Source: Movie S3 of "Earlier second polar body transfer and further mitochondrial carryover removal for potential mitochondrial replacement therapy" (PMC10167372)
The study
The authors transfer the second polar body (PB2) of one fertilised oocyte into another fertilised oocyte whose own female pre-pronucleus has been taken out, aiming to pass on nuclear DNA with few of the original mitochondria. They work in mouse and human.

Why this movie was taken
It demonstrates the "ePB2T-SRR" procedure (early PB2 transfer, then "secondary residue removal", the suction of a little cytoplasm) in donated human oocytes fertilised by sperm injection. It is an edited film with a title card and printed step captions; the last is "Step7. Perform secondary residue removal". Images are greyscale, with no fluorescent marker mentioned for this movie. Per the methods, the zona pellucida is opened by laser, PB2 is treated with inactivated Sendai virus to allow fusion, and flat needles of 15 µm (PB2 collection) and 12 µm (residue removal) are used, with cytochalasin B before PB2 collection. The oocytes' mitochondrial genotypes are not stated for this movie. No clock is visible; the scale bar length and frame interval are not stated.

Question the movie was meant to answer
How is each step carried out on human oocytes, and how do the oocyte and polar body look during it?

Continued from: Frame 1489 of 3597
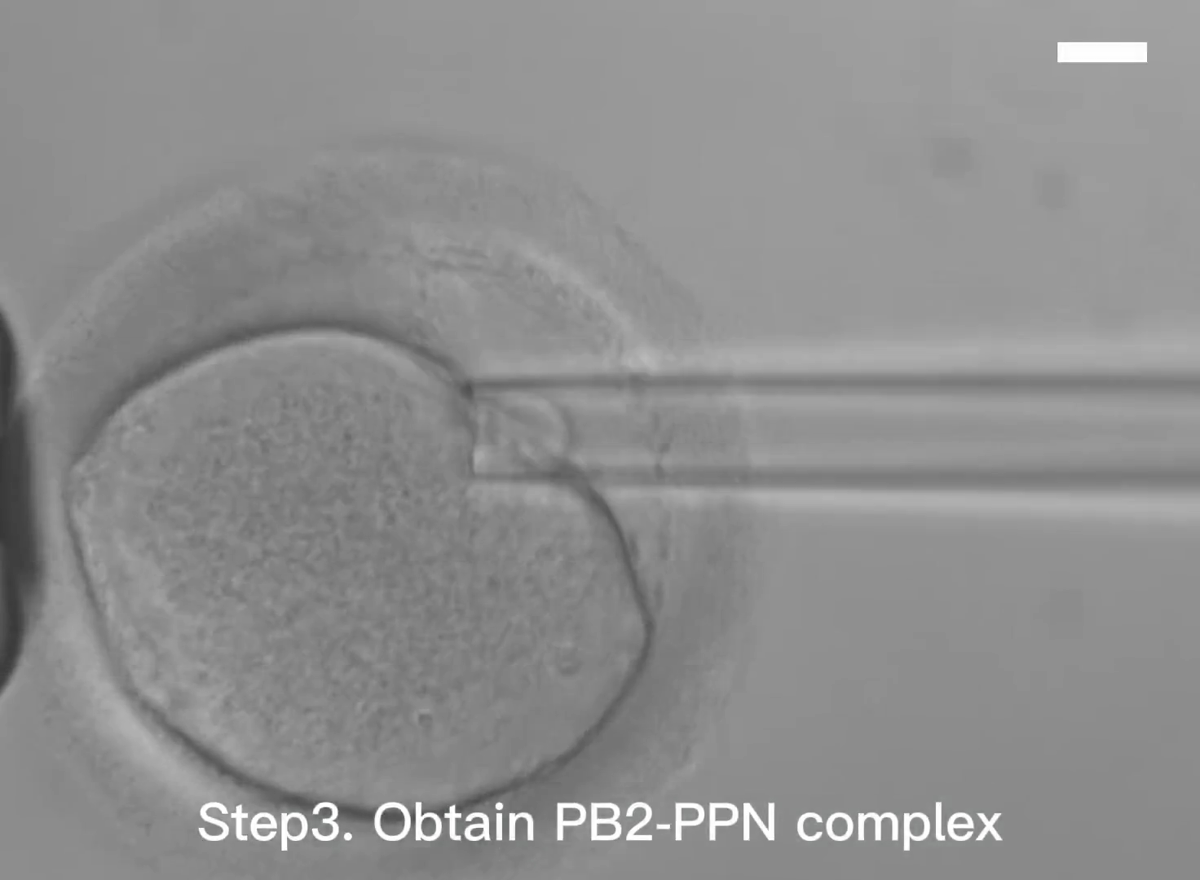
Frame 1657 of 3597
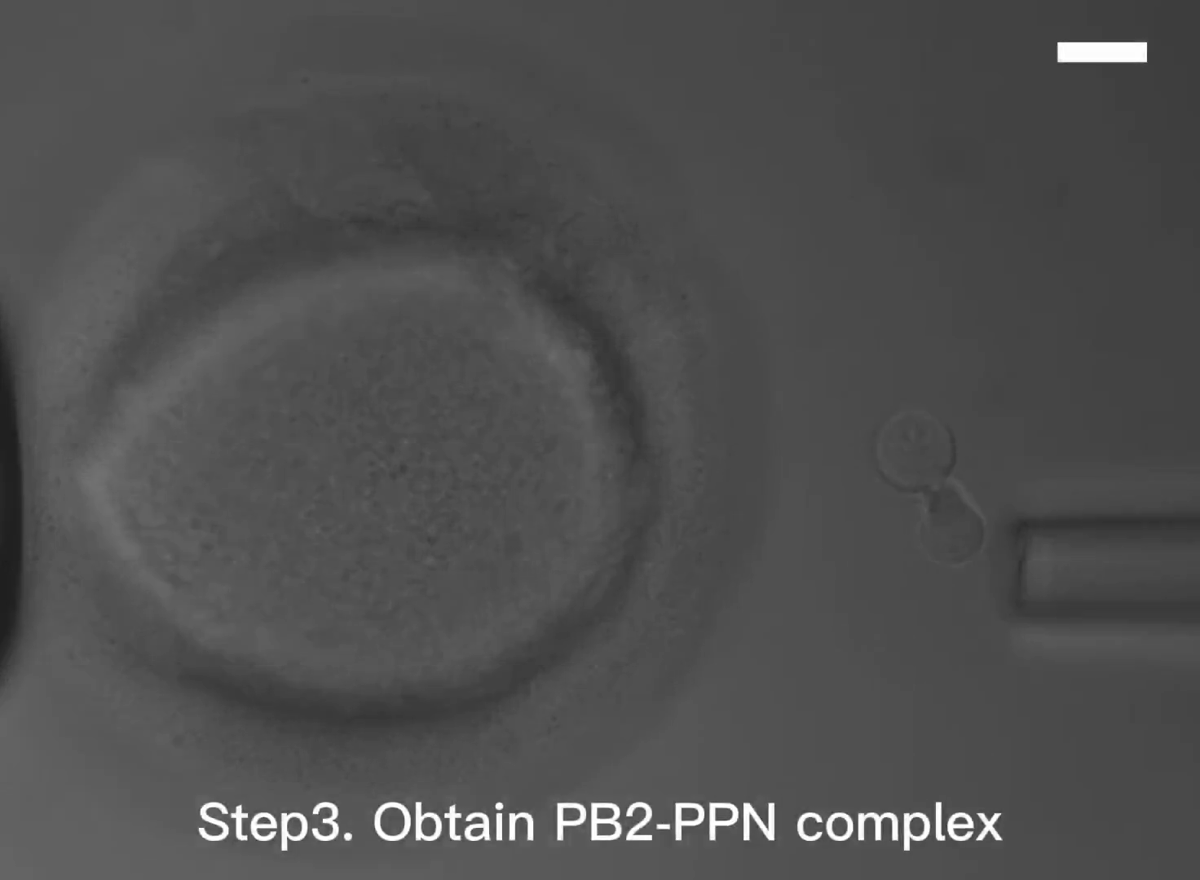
The oocyte gives up the PB2-PPN complex. A second, finely granular packet follows PB2 into the needle, with a constriction between them; as the needle backs out, the oolemma is stretched into a cone toward the zona opening and then parts from the needle. That places the packet's origin in the cortex beneath PB2, where the PPN should lie.

The needle then releases two smooth, rounded bodies joined by a narrow neck. PB2 entered first, so the smaller, deeper body, which exits last, is probably PB2. The larger is then a membrane-bound packet of ooplasm expected to hold the PPN, and its roughly doubled volume fits the procedure card. Both stay round and linked when free, so membranes probably sealed around the stretched cytoplasm. This supports the identification as PB2 and the bridge idea, although a membrane tether without spindle microtubules would also hold them together.

The oocyte has recovered from its deep fold, leaving only a puckered peak near the zona opening, and leaks no ooplasm, suggesting the oolemma resealed. The chromatin is unlabelled, so PPN capture remains inferred. The oocyte's later softening is a focus shift.

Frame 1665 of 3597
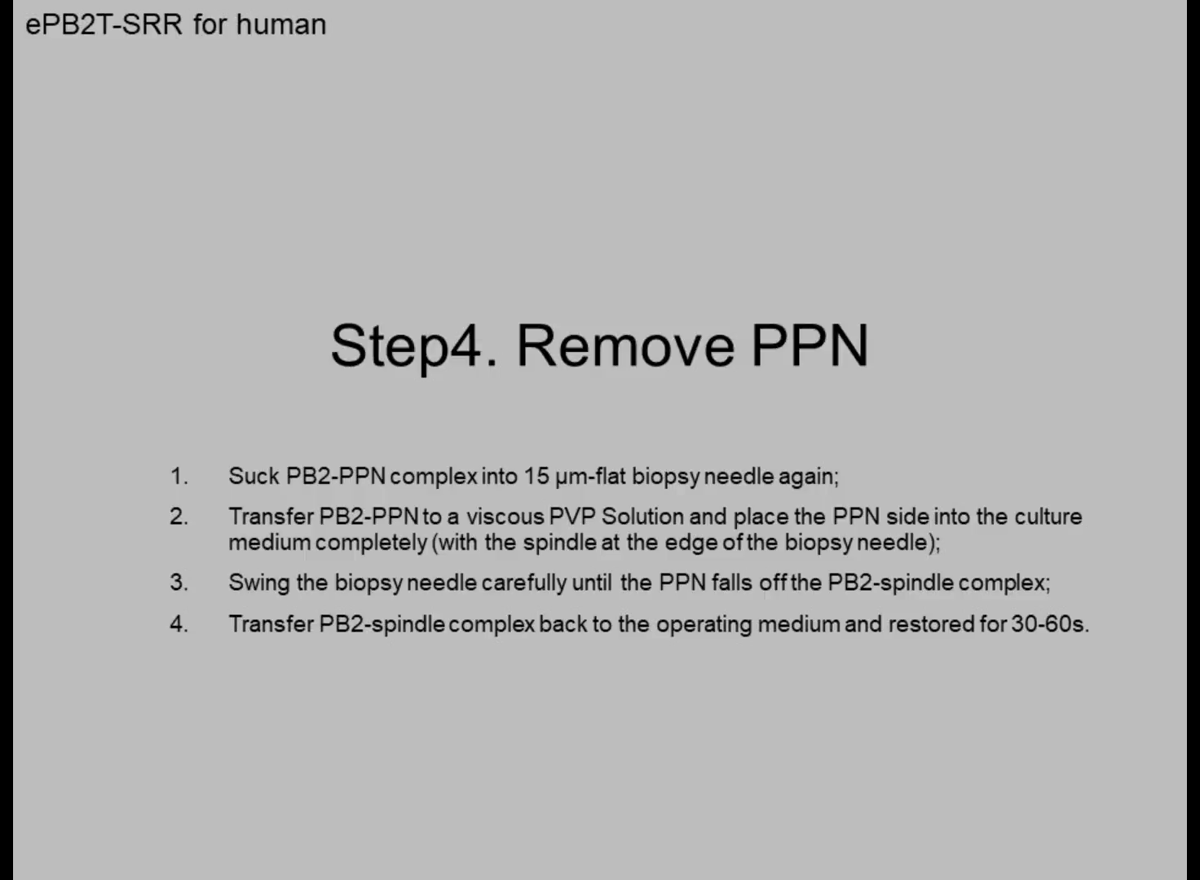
The PB2-PPN complex does not visibly change before the film cuts to a step card, so its separation is not shown yet. The card does say how the pair will be parted: the PPN side is to be sheared off by swinging the needle, leaving PB2 with the spindle.

Discarding the PPN matters because it and PB2 each carry a haploid maternal set, and transferring both would give the recipient an extra genome. The PPN's packet of ooplasm should take most of the carried-along mitochondria with it.

Holding the spindle at the needle's edge probably directs the break to the PPN side, sparing PB2's chromatin. Viscous PVP probably adds drag and steadies the complex. The torn membrane must then reseal, which the 30–60 s rest presumably allows. The card treats the neck as containing spindle but does not prove it. Any cytoplasm left there could still carry mitochondria into the recipient.

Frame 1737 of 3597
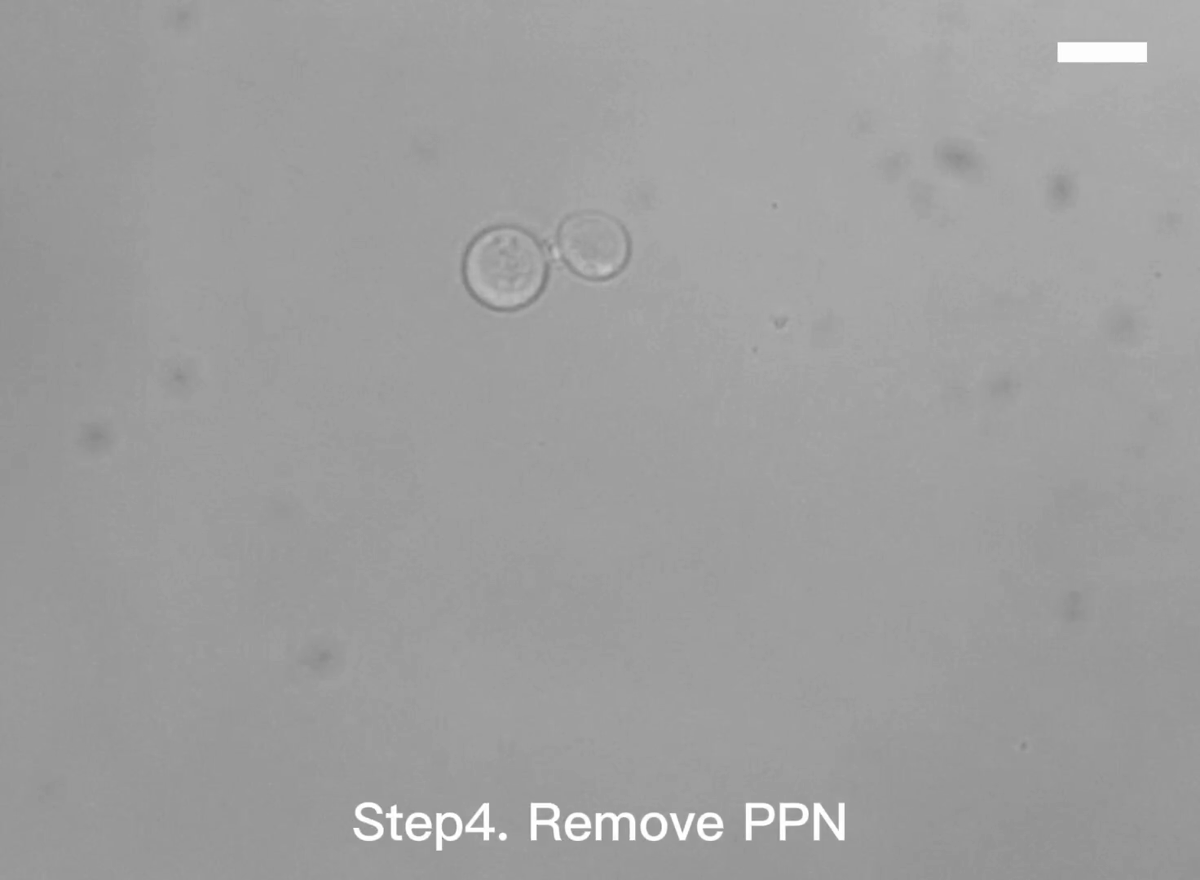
The PB2-PPN complex holds together on its own in the medium, with no needle touching it: two smooth, rounded bodies stay joined by a short, narrow neck. Each has rounded up under its own membrane tension, without blebbing or leakage, so both membranes probably sealed after aspiration, although the cut hides how long they had to recover.

The larger body, probably the ooplasm packet holding the PPN, contains a cluster of coarse granules, while the smaller, probable PB2 looks finer inside. The granules could be organelles carried from the ooplasm, but mitochondria and chromatin cannot be told apart without labels. The size difference still fits a packet somewhat under twice PB2's volume.

Tiny refractile beads in the neck could be midbody remnants or pinched membrane, and do not prove that spindle microtubules cross it. The complex does not visibly change while in view, so this is its state before shearing.

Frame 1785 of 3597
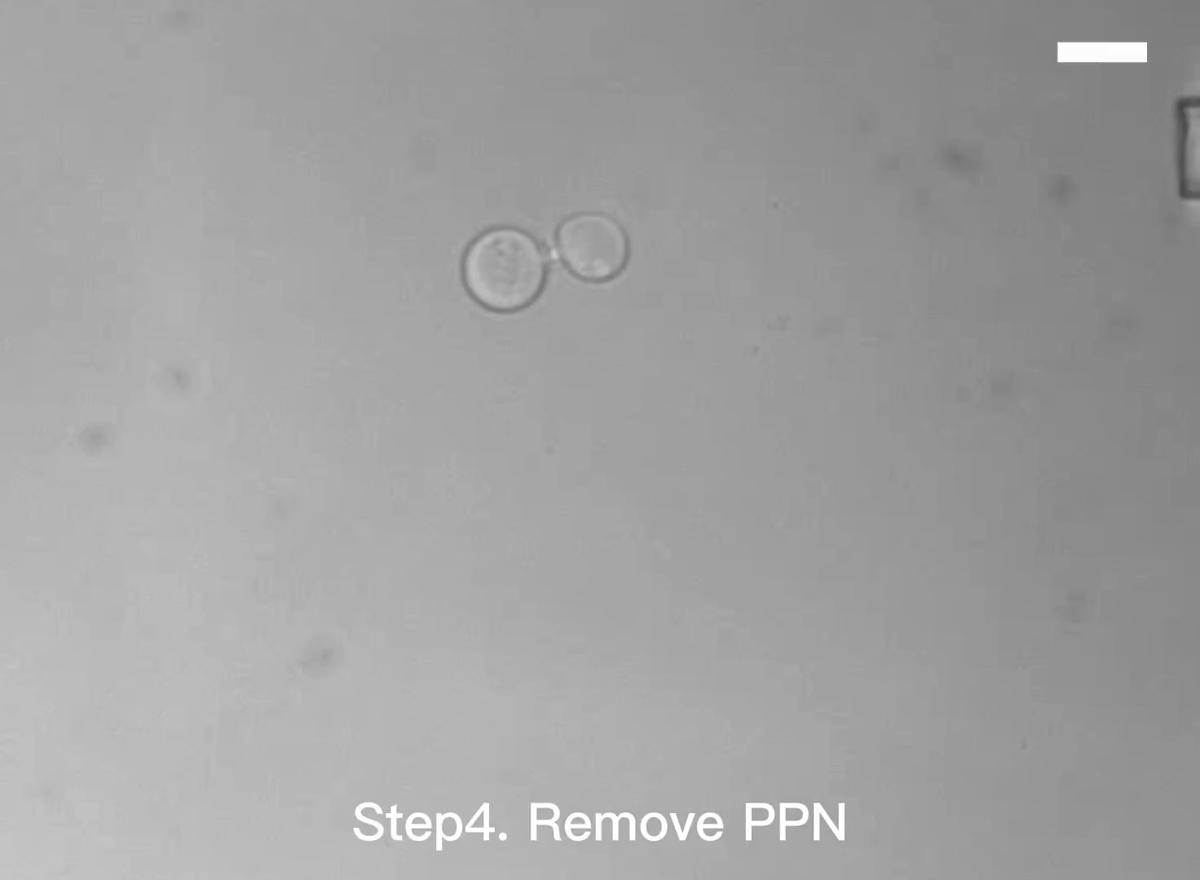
The PB2-PPN complex does not visibly change while the flat needle comes into the same field, still well away from it. Both bodies keep their sizes, smooth outlines and spacing, and the narrow neck neither lengthens nor breaks. Without an outside pull, then, the link shows no sign of finishing abscission over this short, possibly edited stretch. That fits a stable midbody or a simple membrane tether equally well, and cytochalasin B, if still acting, could also slow any actin-dependent narrowing.

The granules and neck beads briefly reverse their contrast and then return as focus changes, so this is not organelle movement or a change in the chromatin. The beads' persistence suggests a refractile structure in or on the neck, but not its composition.

The probable PB2 lies on the side nearer the needle, so it would probably be drawn in first, leaving the PPN packet outside to be sheared off. That step has not begun.

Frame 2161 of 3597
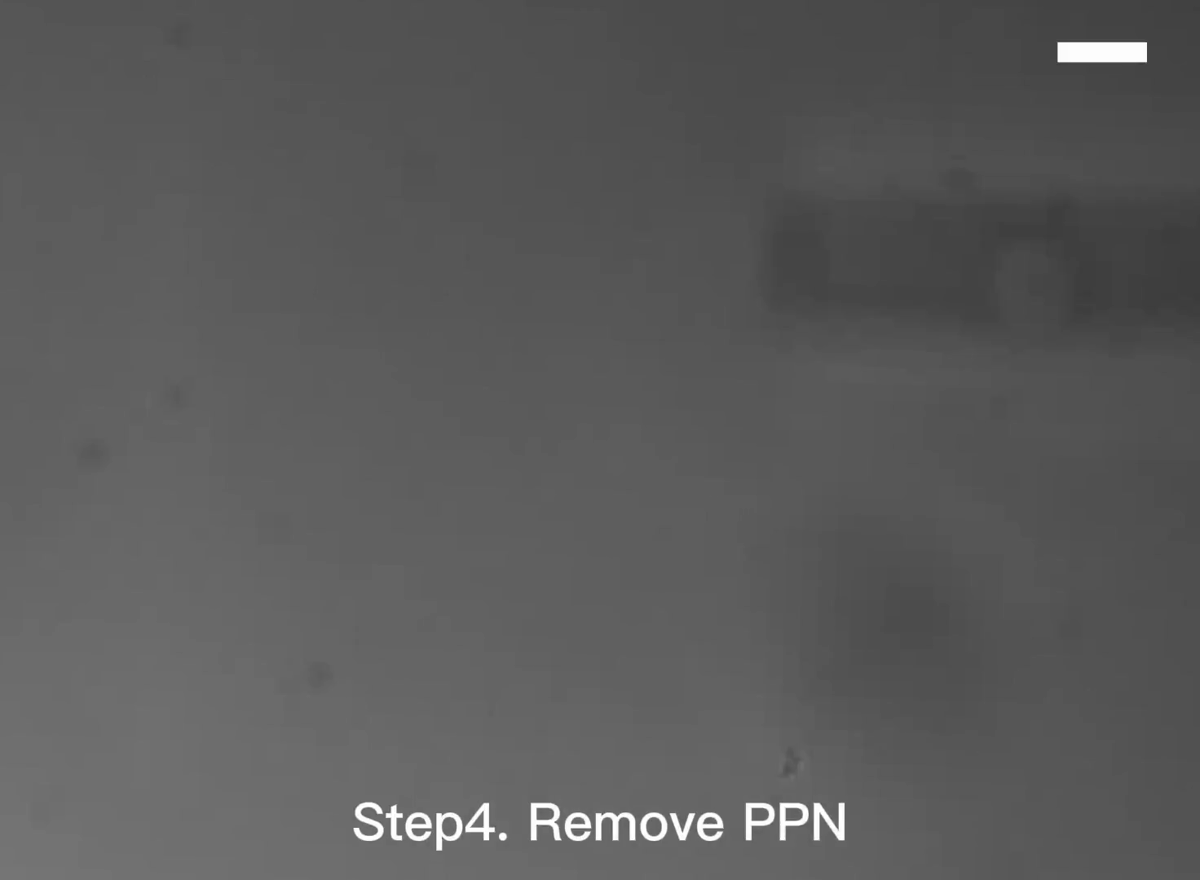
The second polar body is pulled apart from its sister chromatid set. The pair is drawn in smaller body first, carried to another medium, presumably the PVP, and pushed out until the larger packet, expected to hold the PPN, hangs outside the mouth while the probable PB2 stays within. As the needle swings back and forth, viscous drag holds the packet back: it is drawn into a teardrop and the neck into a long, thin thread. The packet still follows the needle for a time, then stays behind as the needle moves off. It is round, with no visible stump or leakage, so its membrane has probably resealed. The instant of the break is not resolved.

PB2 keeps the connection, as the card intended. PB2 too becomes a teardrop, with a bright bead at the base of its strand; as it is drawn deeper, the strand lengthens to roughly twice its first extent, its tip near the needle mouth. This looks like passive stretching, with the tip perhaps stuck to glass or dragged by PVP, and says little about whether spindle microtubules form its core. Cytoplasm in it would travel with PB2 and could carry some mitochondria.

The needle then lifts away with PB2 aboard; its later blurring is defocus, not lysis. PPN removal still cannot be confirmed without labelled chromatin.

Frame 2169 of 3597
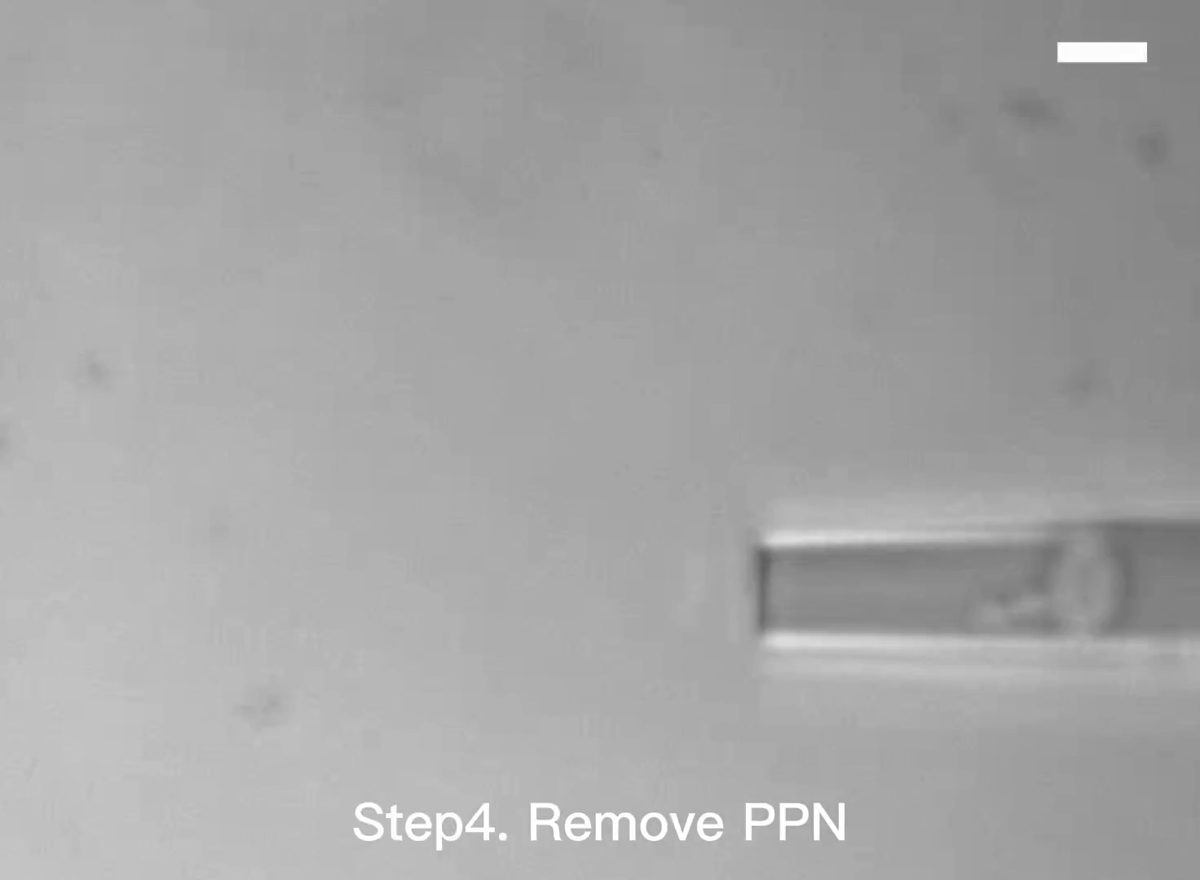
A probable PB2 is again alone in the needle, now a compact body with a short, knobbed stalk pointing toward the mouth, instead of a teardrop with a long strand. If it is the same cell, it has rounded up under its own membrane tension after the pull ended, in a step the film cuts. That identity is not secure: across the cut the needle looks about a fifth wider, so a different needle or cell, or a change of magnification, is possible. A shorter stalk therefore cannot be taken as measured recoil, nor as evidence for or against spindle microtubules.

The body is out of focus, and its apparent fit from wall to wall of the bore is probably blur, so whether it is squeezed cannot be judged. No leakage is evident. The stalk ends in a swelling, probably midbody remnant or resealed membrane with a little cytoplasm, and could still carry some mitochondria. The presumed PPN packet is no longer in view. The card's next step, returning PB2 to operating medium for 30–60 s, would fit a cell recovering its shape.

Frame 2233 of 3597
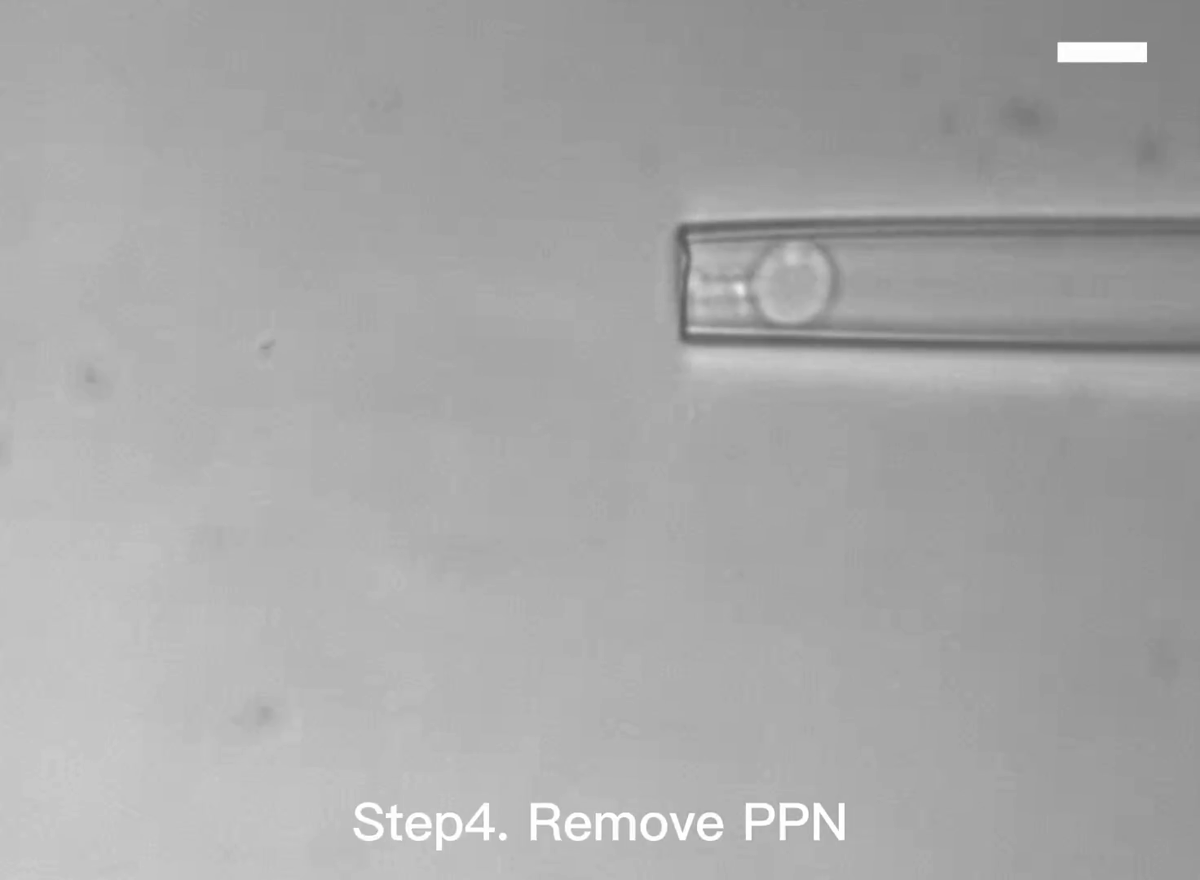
The isolated PB2 is a smooth sphere and keeps its stalk as it is carried toward the needle mouth, probably by gentle outward pressure. In sharp focus it has clear space beside it in the bore, so the glass is not squeezing it. The unbroken outline, without blebs or leakage, supports resealing after shearing.

The stalk, with a refractile bead at its base and a small terminal knob, keeps roughly the same length and swings from oblique to nearly in line with the needle as PB2 advances. Its failure to crumple while leading the way would fit residual midbody microtubules, but a resealed membrane tube held straight by viscous medium would look much the same.

A small bright inclusion near PB2's edge could be an organelle or vesicle; it cannot be called chromatin. PB2 has not left the needle, and neither fusion nor mitochondrial content is tested here.

